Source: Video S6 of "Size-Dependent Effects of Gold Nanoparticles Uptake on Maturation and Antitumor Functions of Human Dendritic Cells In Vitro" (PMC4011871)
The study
The authors grow immature dendritic cells from blood monocytes of healthy donors, give them 10 nm or 50 nm gold nanoparticles, trigger maturation with LPS (a TLR4 agonist) or with heat-killed tumour cells, and test uptake, maturation and calcium signalling.

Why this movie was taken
It is one of a set of calcium recordings made after 24 h of culture. These cells were kept with LPS (100 ng/ml) plus 50 nm gold nanoparticles (10 µg/ml); companion movies show LPS alone and LPS plus 10 nm particles. Cells sit on coated cover-slips and are loaded with Fluo-3, a calcium dye that brightens when calcium rises. Single panel, confocal, false colour: the bar at left appears to run from black/blue (low) to yellow/white (high). Light scattered by gold was detected in a separate channel; whether the small whitish specks are that signal is not stated. The printed clock runs from 0 to about 285 s, roughly 1 s per movie frame. Scale bar 25 µm.

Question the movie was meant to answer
How does calcium behave over time in individual cells after this treatment, and does it differ from cell to cell?

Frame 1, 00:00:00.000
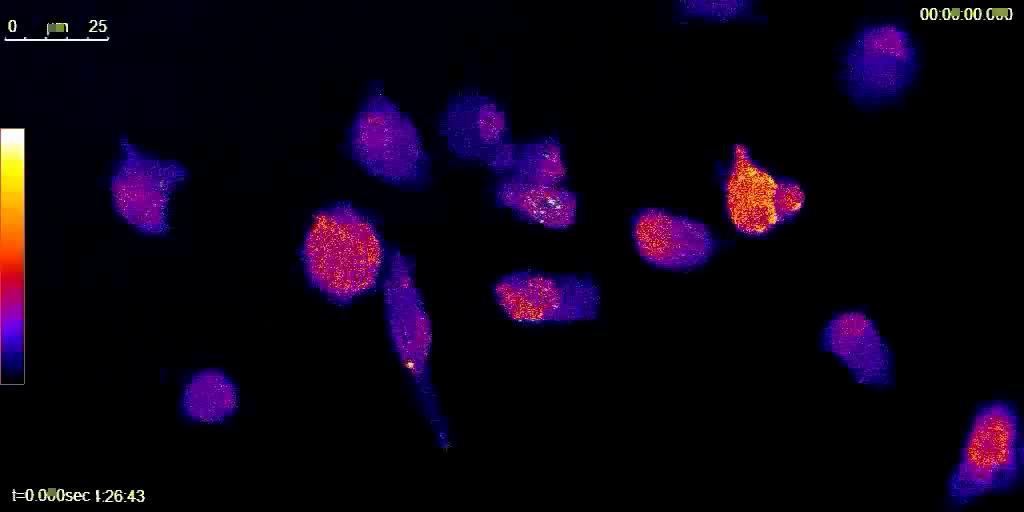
These are human monocyte-derived dendritic cells, sentinels that engulf material and, when LPS engages TLR4, mature from antigen capture toward T-cell priming. Pumps in the plasma membrane and ER normally hold their cytosolic calcium near 100 nM. IP3-gated release from the ER, followed by store-operated entry through STIM/Orai channels, can raise it briefly or in repeated spikes that feed into migration, cytokine production and maturation. After 24 h with LPS and 50 nm gold, the recording probes ongoing calcium behaviour rather than the first response to LPS; no new stimulus is mentioned.

The population already looks uneven. Most cells give low Fluo-3 signal, a few are intermediate, and one tapered cell touching a small bright neighbour is highest. Because Fluo-3 is not ratiometric, this could reflect calcium, dye loading or cell thickness; only changes over time within a cell will help separate them. The brighter, off-centre zone in several cells may be the nucleus or the thick cell body. Shapes range from round to a spindle with a long, thin process, so adhesion or polarization probably differs too. Whitish specks clustered in one cell, and one near the base of the spindle's process, could be gold held in endosomes or lysosomes, but their identity is unconfirmed.

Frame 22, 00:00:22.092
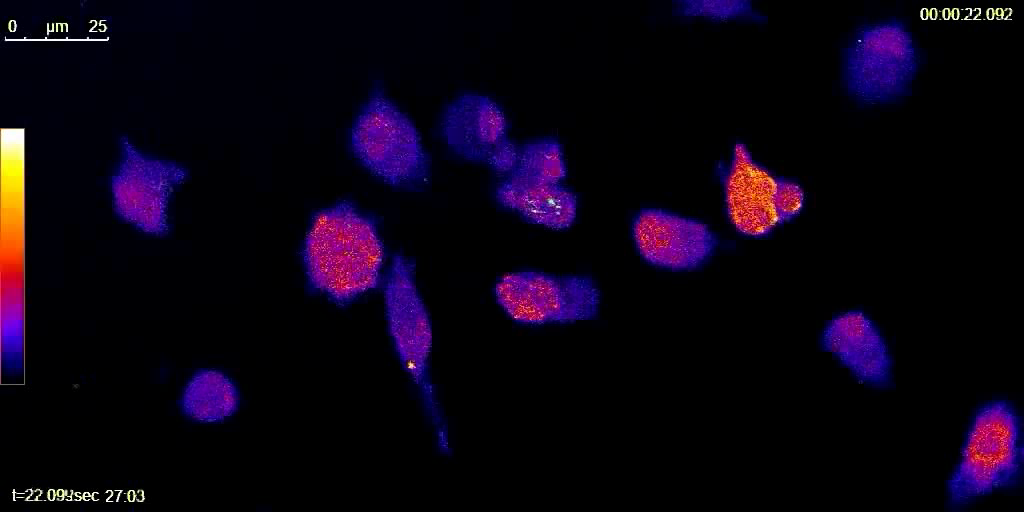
The dendritic cells hold their calcium steady over these 22 s: none shows the abrupt rise and slower fall expected if IP3 receptors opened and emptied ER stores. The tapered cell and its small neighbour remain brightest and the dim cells remain dim, so the differences between cells are sustained rather than one cell being caught mid-spike. That fits stable differences in resting calcium, where leak and pumping balance, but equally in dye loading or thickness. Fluo-3 fades slightly in the large round cell and a few others; a drift this gradual and shared is more likely mild bleaching or dye loss than calcium removal. Slow oscillators could still be between spikes.

The whitish specks persist in the same cell and at the base of the spindle's process, shifting only slightly within the cluster. Elementary calcium puffs usually last under a second, so lasting objects such as gold-filled endosomes or lysosomes become more likely, though unproven.

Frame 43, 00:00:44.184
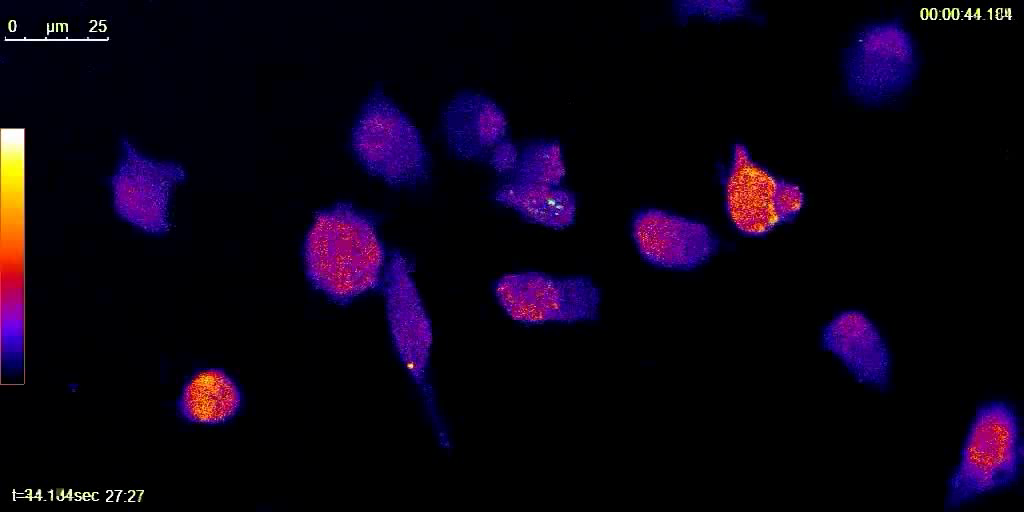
The small, round, isolated dendritic cell near the spindle cell has launched a calcium rise. Its Fluo-3 stayed near baseline until about 35 s, edged up until 40 s, then climbed steeply over about 4 s to rival the tapered cell by 44 s. Its outline and position barely change, so thickness or dye loading cannot explain a jump this fast; cytosolic calcium must have risen.

A slow foot followed by a steep climb fits regenerative release, in which IP3 receptors opened by IP3 are further activated by the calcium they release. Entry through Orai or another channel could do the same, and the frames cannot separate them. One half of the cell is brighter, which could reflect a release site, a spreading wave or the nucleus.

No other cell jumps, which argues for a cell-autonomous trigger rather than a strong shared bath signal. The spindle cell alone brightens a little from about 31 s, mainly in the half toward the large round cell; that could be a small local calcium rise or a slight change in thickness, and a link to the round cell is only a guess. The round cell shows no obvious specks, so nothing ties the event to gold. Whether it is a spike or a sustained rise depends on its recovery.

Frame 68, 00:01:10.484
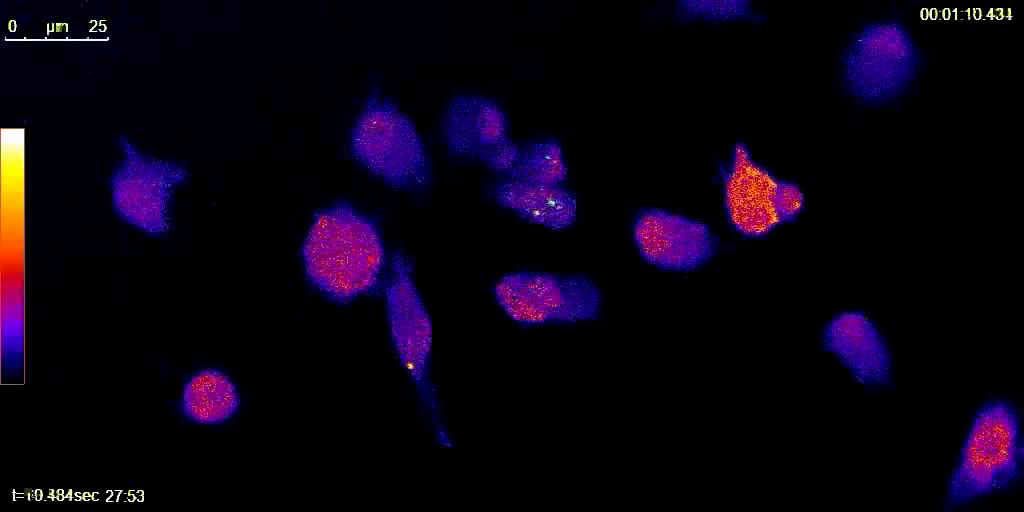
The small round dendritic cell is clearing its calcium, so the rise at 44 s was a transient rather than a lasting shift. Its Fluo-3 loses about a quarter of its gain within about 4 s, holds on a plateau until about 60 s, then declines to an intermediate level by 66-70 s. Its neighbours dim far less, so bleaching cannot account for this fall.

The quick drop probably reflects release channels closing while SERCA pumps refill the ER and plasma-membrane pumps export calcium. The plateau would fit store-operated entry through Orai or continued weaker release, but neither is proven. The half that stays brighter through the early decay was slightly the dimmer one at rest, so fixed thickness does not explain it; calcium-bound dye in the nucleus or stronger local release would.

No other cell spikes. The spindle cell's small gain, strongest in the half toward the large round cell, peaks at about 48 s and fades by about 62 s. The tapered cell stays brightest but fades slowly, so its signal is either sustained calcium or heavier dye loading. Specks shift within the clustered cells without an accompanying calcium rise. A faint pale patch shows inside the small round cell at about 58-60 s, well after the rise began, so its arrival did not visibly start it.

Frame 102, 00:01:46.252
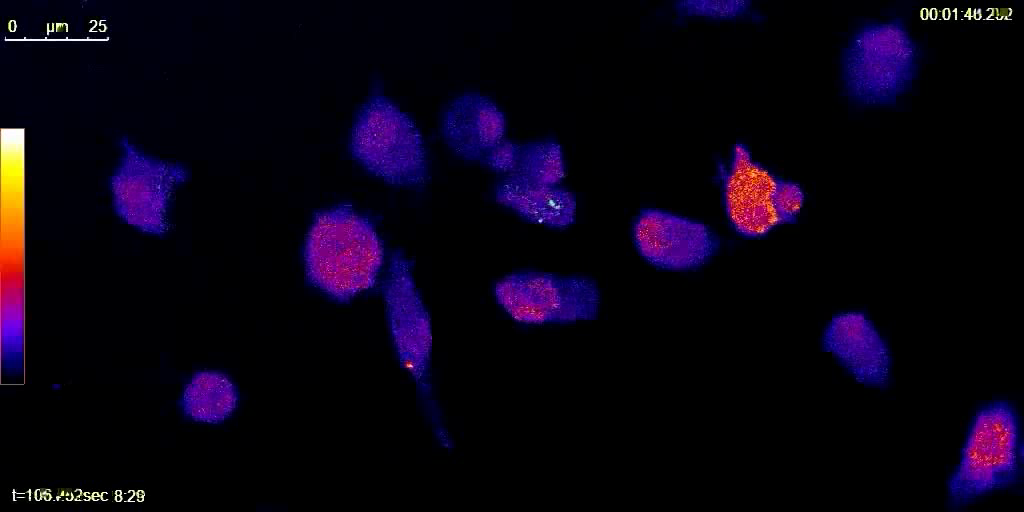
The small round dendritic cell nears recovery, but its calcium falls in steps rather than smoothly. Its Fluo-3 drops between 72 and 78 s, rebounds slightly to about 83 s, drops again, rebounds a second time at about 95 s, then falls to a low level by 103-106 s. Both halves of the cell rebound together, so these are probably cell-wide pulses of renewed release or entry, each too weak to outrun the SERCA and plasma-membrane pumps. They lie about 12 s apart, but two small bumps do not establish an oscillation. The main transient thus lasts roughly a minute.

The other cells stay without spikes, and nearly all fade, consistent with bleaching. The tapered cell remains the brightest for over 100 s although it has lost roughly a sixth of its displayed signal, so any calcium elevation there is sustained rather than pulsed, though heavier dye loading still fits.

The earlier notes grouped the specks too readily: those in the clustered cells have a tint outside the calcium scale, favouring the gold-scatter channel, whereas the spindle's spot falls within the scale and could be dye trapped in an organelle. The upper clustered cell's speck disappears, perhaps by leaving the focal plane.

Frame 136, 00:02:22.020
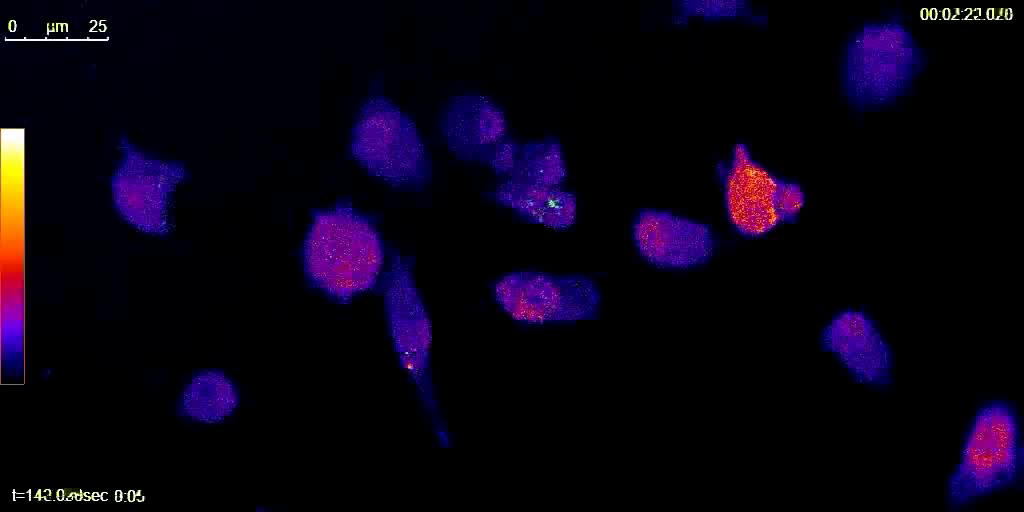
The lower clustered dendritic cell, the one carrying most of the pale specks, makes a modest calcium rise. Its Fluo-3 had been fading steadily, turns up from about 133 s and reaches a plateau by about 140 s, mostly in the speck-rich half of the cell. The upper cell pressed against it does not brighten, so bleaching or a change in the whole field cannot explain it. Limited IP3-driven release or local entry would fit; a local shift in thickness or focus remains possible for so small a change. The specks were there long before, so nothing shows that they started it.

The small round cell is still removing calcium at the start of this interval. Its Fluo-3 falls until about 125-130 s, then flattens without a further rebound, so the whole event, tail included, lasts about 85 s. This slow tail probably reflects pumps working against residual entry or leak; the final level lies below the level before the spike, which bleaching helps to explain.

No dendritic cell spikes strongly. The tapered cell stays brightest past 140 s, with sustained calcium and heavier dye loading still unresolved.

Pale specks reappear in the upper clustered cell, and one shows up in the spindle cell late on. This probably reflects vesicles, perhaps carrying gold, moving through the focal plane. Fluo-3 does not rise with them in those two cells.

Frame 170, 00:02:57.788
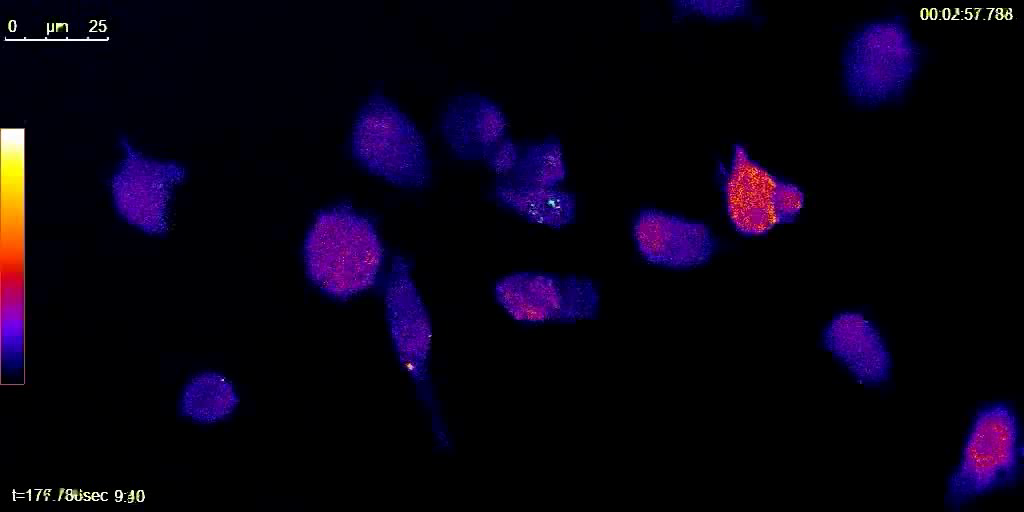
The lower clustered dendritic cell gives up its modest calcium gain. Its Fluo-3 holds near its plateau until about 155 s, then declines and matches the fading of the rest of the cell by about 175-180 s, so the rise was a transient of roughly 45 s. Pumps probably overtook a weak release or entry, although a local focal change is not excluded. Its specks persist and rearrange throughout, before and after the calcium change alike.

The other cells stay quiet: none spikes over these 36 s. The small round cell has stayed low for about 45 s since its Fluo-3 levelled off. It has probably refilled some of its ER store by now, so the continuing silence would fit IP3 falling below the release threshold. A cycle longer than the recording so far remains possible. The tapered cell is still brightest near 178 s, and its slow decline favours neither sustained calcium nor heavier dye loading. Fading in most cells still fits bleaching.

A pale speck appears on the spindle cell's flank from about 157-160 s, probably a particle at its surface or in a peripheral vesicle, with no cytosolic calcium rise in this interval. A speck also shows at the small round cell's edge from about 157 s and again in the current frame. Out-of-focus gold there therefore cannot be excluded, but this late appearance does not link gold to its large transient.

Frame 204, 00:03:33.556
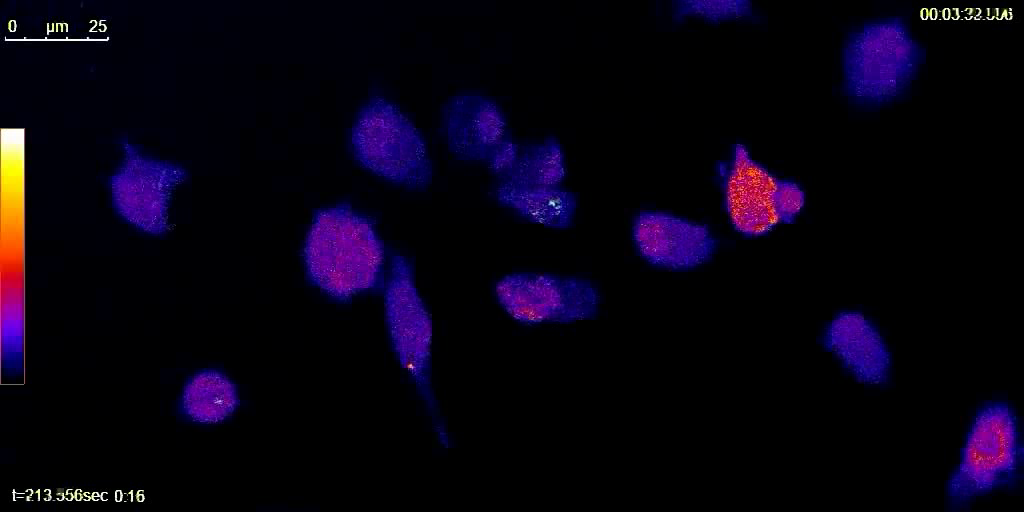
The small round dendritic cell makes a second calcium rise, much weaker than its first. Its Fluo-3 is low near 195 s, lifts slightly from about 200 s, then climbs mainly between 206 and 210 s, peaks at 210-212 s and is just starting to slip by 213 s. Bleaching would dim it, and the large round and tapered cells only fade. A slow foot and then a climb of about 4 s repeat the shape of the first rise on a smaller scale, which fits release that becomes only partly regenerative, or a brief channel entry.

This weakens the last note's idea that IP3 had fallen below the release threshold: the cell is active again about 165 s after its first rise, though two events do not establish a rhythm.

A faint pale speck shows inside this cell at about 203 s, during the slow foot, and is brightest from about 211 s, at the calcium peak. It lies where the faint patch at 58-60 s lay, so it is probably the same particle or vesicle. Its timing overlaps the rise, but that cannot show cause, and a focal shift could reveal the speck and add some brightness.

The spindle cell also brightens gently from about 198 s, without a spike. The dim round cell beyond the tapered cell dips near 185 s and recovers by about 200 s, a slow fluctuation that could be calcium or focus. The tapered cell stays brightest.

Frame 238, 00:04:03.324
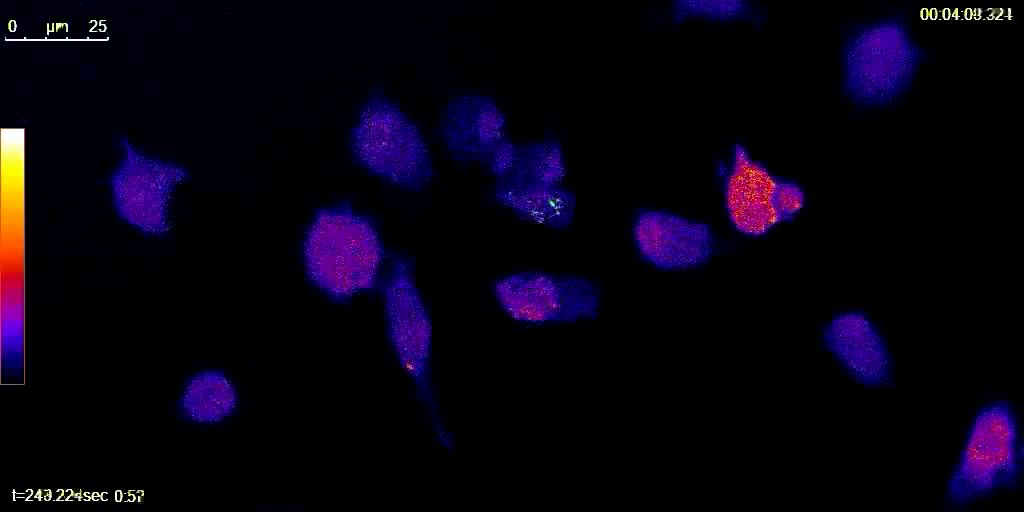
The small round dendritic cell lets its second, weak calcium rise subside. Its Fluo-3 falls quickly from about 213 to 219 s, then eases down a slow tail and is near, but still slightly above, its level before the rise by 249 s. Calcium release or entry probably recruited too few IP3 receptors to reach the first event's size, so SERCA and plasma-membrane pumps prevailed within seconds and a small residual entry or leak kept the tail raised. Partly refilled stores or lower IP3 could explain the smaller response, but neither is measured, and a small focal shift could add to so modest a change.

The pale speck inside this cell fades by about 220 s, as the calcium signal makes its fast drop. The two therefore overlap in time, which could mean a shared focal movement or coincidence as well as a link.

The spindle cell's gentle swell peaks at about 217-222 s, spans the whole cell body and is mostly gone by about 250 s. Slow, low-level release or entry would fit, or a change in thickness. Its flank speck, present since before the swell, goes by about 231-247 s. Specks in the lower clustered cell rearrange without a calcium rise there in this interval. No cell makes a large spike, and the tapered cell stays brightest while fading.

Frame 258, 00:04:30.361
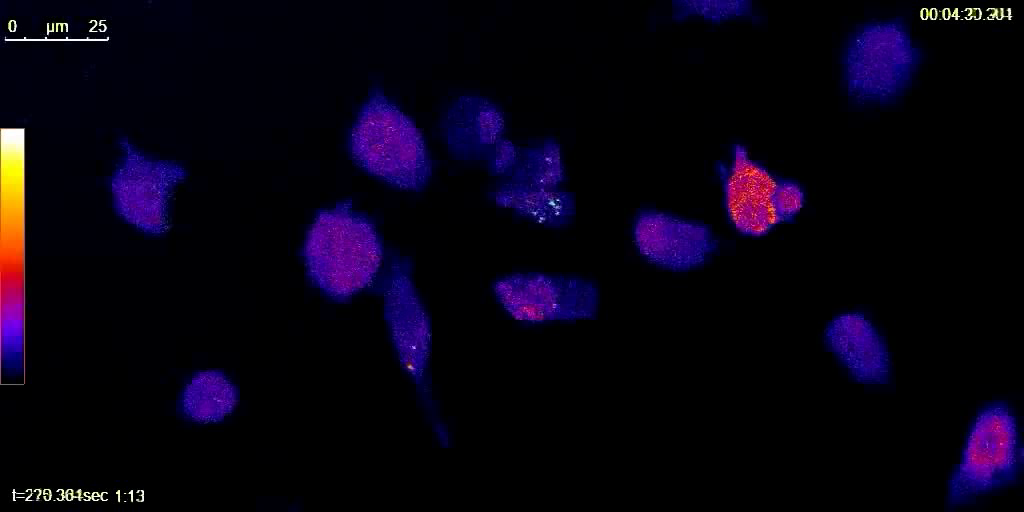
The oval dendritic cell above the large round one is starting a calcium rise. Its Fluo-3 stays low until about 263 s at most edging up, lifts by 267 s and is clearly higher across the cell body at 270 s, while the large round cell beside it does not brighten. Bleaching cannot produce this, and the outline barely changes, so early IP3-driven release or channel entry is plausible. Again a slow foot comes before the faster climb. With the gain resting mainly on the latest frames, a focal shift or flicker remains possible.

The small round cell stays low with no third rise, so its pumps are holding the recovery from its weak second event. The tapered cell remains brightest but keeps fading.

Pale specks reappear in the upper clustered cell, and one still shows just above the spindle's persistent spot, probably vesicles or particles moving through focus. The spindle's cytosol dims through this interval after its gentle swell, so the specks there do not go with rising calcium now. The dim round cell beyond the tapered cell also dims.

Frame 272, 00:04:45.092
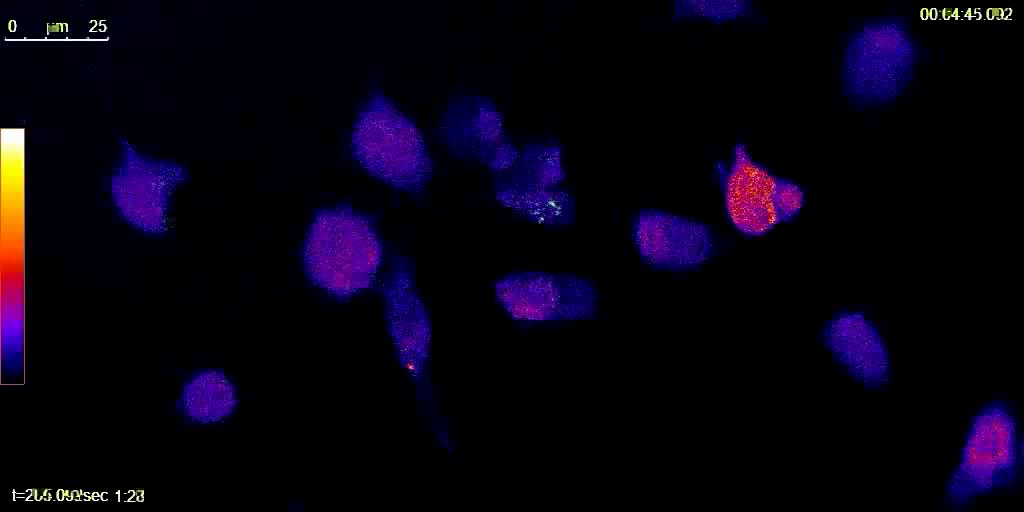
The oval dendritic cell makes a brief calcium transient. Its Fluo-3 climbs steeply from 270 s, nearly doubles at a maximum of about 273-277 s, falls from about 278 s and is mostly recovered by 285 s, though still somewhat above its earlier level. The gain builds and decays over many frames in both halves of the cell while the large round neighbour only fades, so flicker is excluded and a local focal shift is unlikely.

Lasting roughly 20 s, this rise is weaker and much shorter than the small round cell's first transient, yet larger than that cell's second. A single burst of IP3-driven release or a brief channel opening, quickly countered by SERCA and plasma-membrane pumps and without the plateau of the first event, would fit. No persistent specks are evident in this cell, so its transient needs no visible gold. The spindle's upper speck vanishes while its cytosol is dim and fading.

The small round cell stays low and the tapered cell brightest, its cause still unresolved. Over 285 s, calcium behaviour is mostly quiet, with clear, unsynchronized transients in two cells and weaker, less certain rises in the lower clustered and spindle cells. Attributing any of this to gold requires comparison with cells given LPS alone.

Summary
These monocyte-derived dendritic cells, kept for 24 h with LPS and 50 nm gold, spend most of the 285 s in calcium quiescence, in which pumps are expected to balance leak. Against that background, the small round cell raises its calcium abruptly between about 40 and 44 s after a slow foot. It holds a plateau until about 60 s, then recovers in steps, with small rebounds at about 83 and 95 s, and levels off near 125-130 s. This probably reflects release or entry followed by SERCA and plasma-membrane pumping against renewed weak release. The same cell makes a weaker rise that climbs mainly at 206-210 s, drops by about 219 s and has largely subsided by 249 s. The oval cell above the large round one nearly doubles its signal for about 20 s, peaking at 273-277 s and mostly recovered by 285 s.

Two weaker changes are less certain. The speck-bearing lower clustered cell brightens from about 133 s, mainly in one half, and returns by about 175-180 s. The spindle cell brightens gently at about 31-62 s, mainly at one end, and again at about 198-250 s.

The tapered cell remains brightest but loses roughly a quarter to a third of its displayed signal. Nearly all other cells fade, many by a third to a half, so bleaching or dye loss is likely, although a slow calcium decline is not excluded.

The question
The movie answers the question partly. Calcium behaviour does differ between cells: of about fifteen in view, one gives a strong transient (about 40-130 s) and a weak second one (about 200-249 s), one gives a brief transient (about 263-285 s), two show weaker rises, and the rest show no clear transient. The 44 and 70 s frames, compared with 0 and 142 s, show the first event best; 211-213 s shows the second, and about 275 s the oval cell's. The clear events are not synchronized. Standing brightness differences cannot be read as calcium, because Fluo-3 is not ratiometric.

In the companion recording with LPS alone, one cell of about a dozen makes one clear transient and most are quiet; with LPS plus 10 nm gold, several cells fire and some do so repeatedly. This 50 nm field looks closer to LPS alone. With one field per condition compared here, and different brightness and loading, that is a hint and not a measured effect of gold or particle size. Slow oscillators need longer recordings.

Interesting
The small round cell's second rise, about 165 s after its first, has a similar foot and climb but is far smaller and lacks the plateau. Partly refilled stores, lower IP3 or a small focal shift could explain it. I am confident of the first event and the oval cell's, and moderately so of the second. Longer ratiometric recordings in calcium-free medium, with SERCA, IP3-receptor or Orai inhibitors, would separate release from entry. Orai1 and STIM1 carry much of the calcium entry needed for LPS-induced maturation of human dendritic cells [PMC3659124], so this pathway is a reasonable candidate here.

The tapered cell and its attached small neighbour stay bright without spiking. This could be sustained calcium, perhaps from stress or contact, or heavier dye loading; I cannot choose. A similarly bright tapered cell in the 10 nm companion dims abruptly late on, which would fit sudden calcium removal or dye leak, so such brightness need not be permanent. Fura-2 or end-point calibration with ionophore and chelator, plus a viability dye, would test it.

Pale specks may be gold-bearing endosomes or lysosomes moving through focus; their identity is uncertain. They mostly persist and rearrange without a calcium change, and the oval cell fires with no persistent speck. Yet the lower clustered cell's modest rise is strongest in its speck-rich half, and a speck in the small round cell shows briefly during both of its transients, so coupling is neither shown nor excluded. Separate scatter and Fluo-3 channels, LysoTracker, z-stacks and correlative electron microscopy would test it.

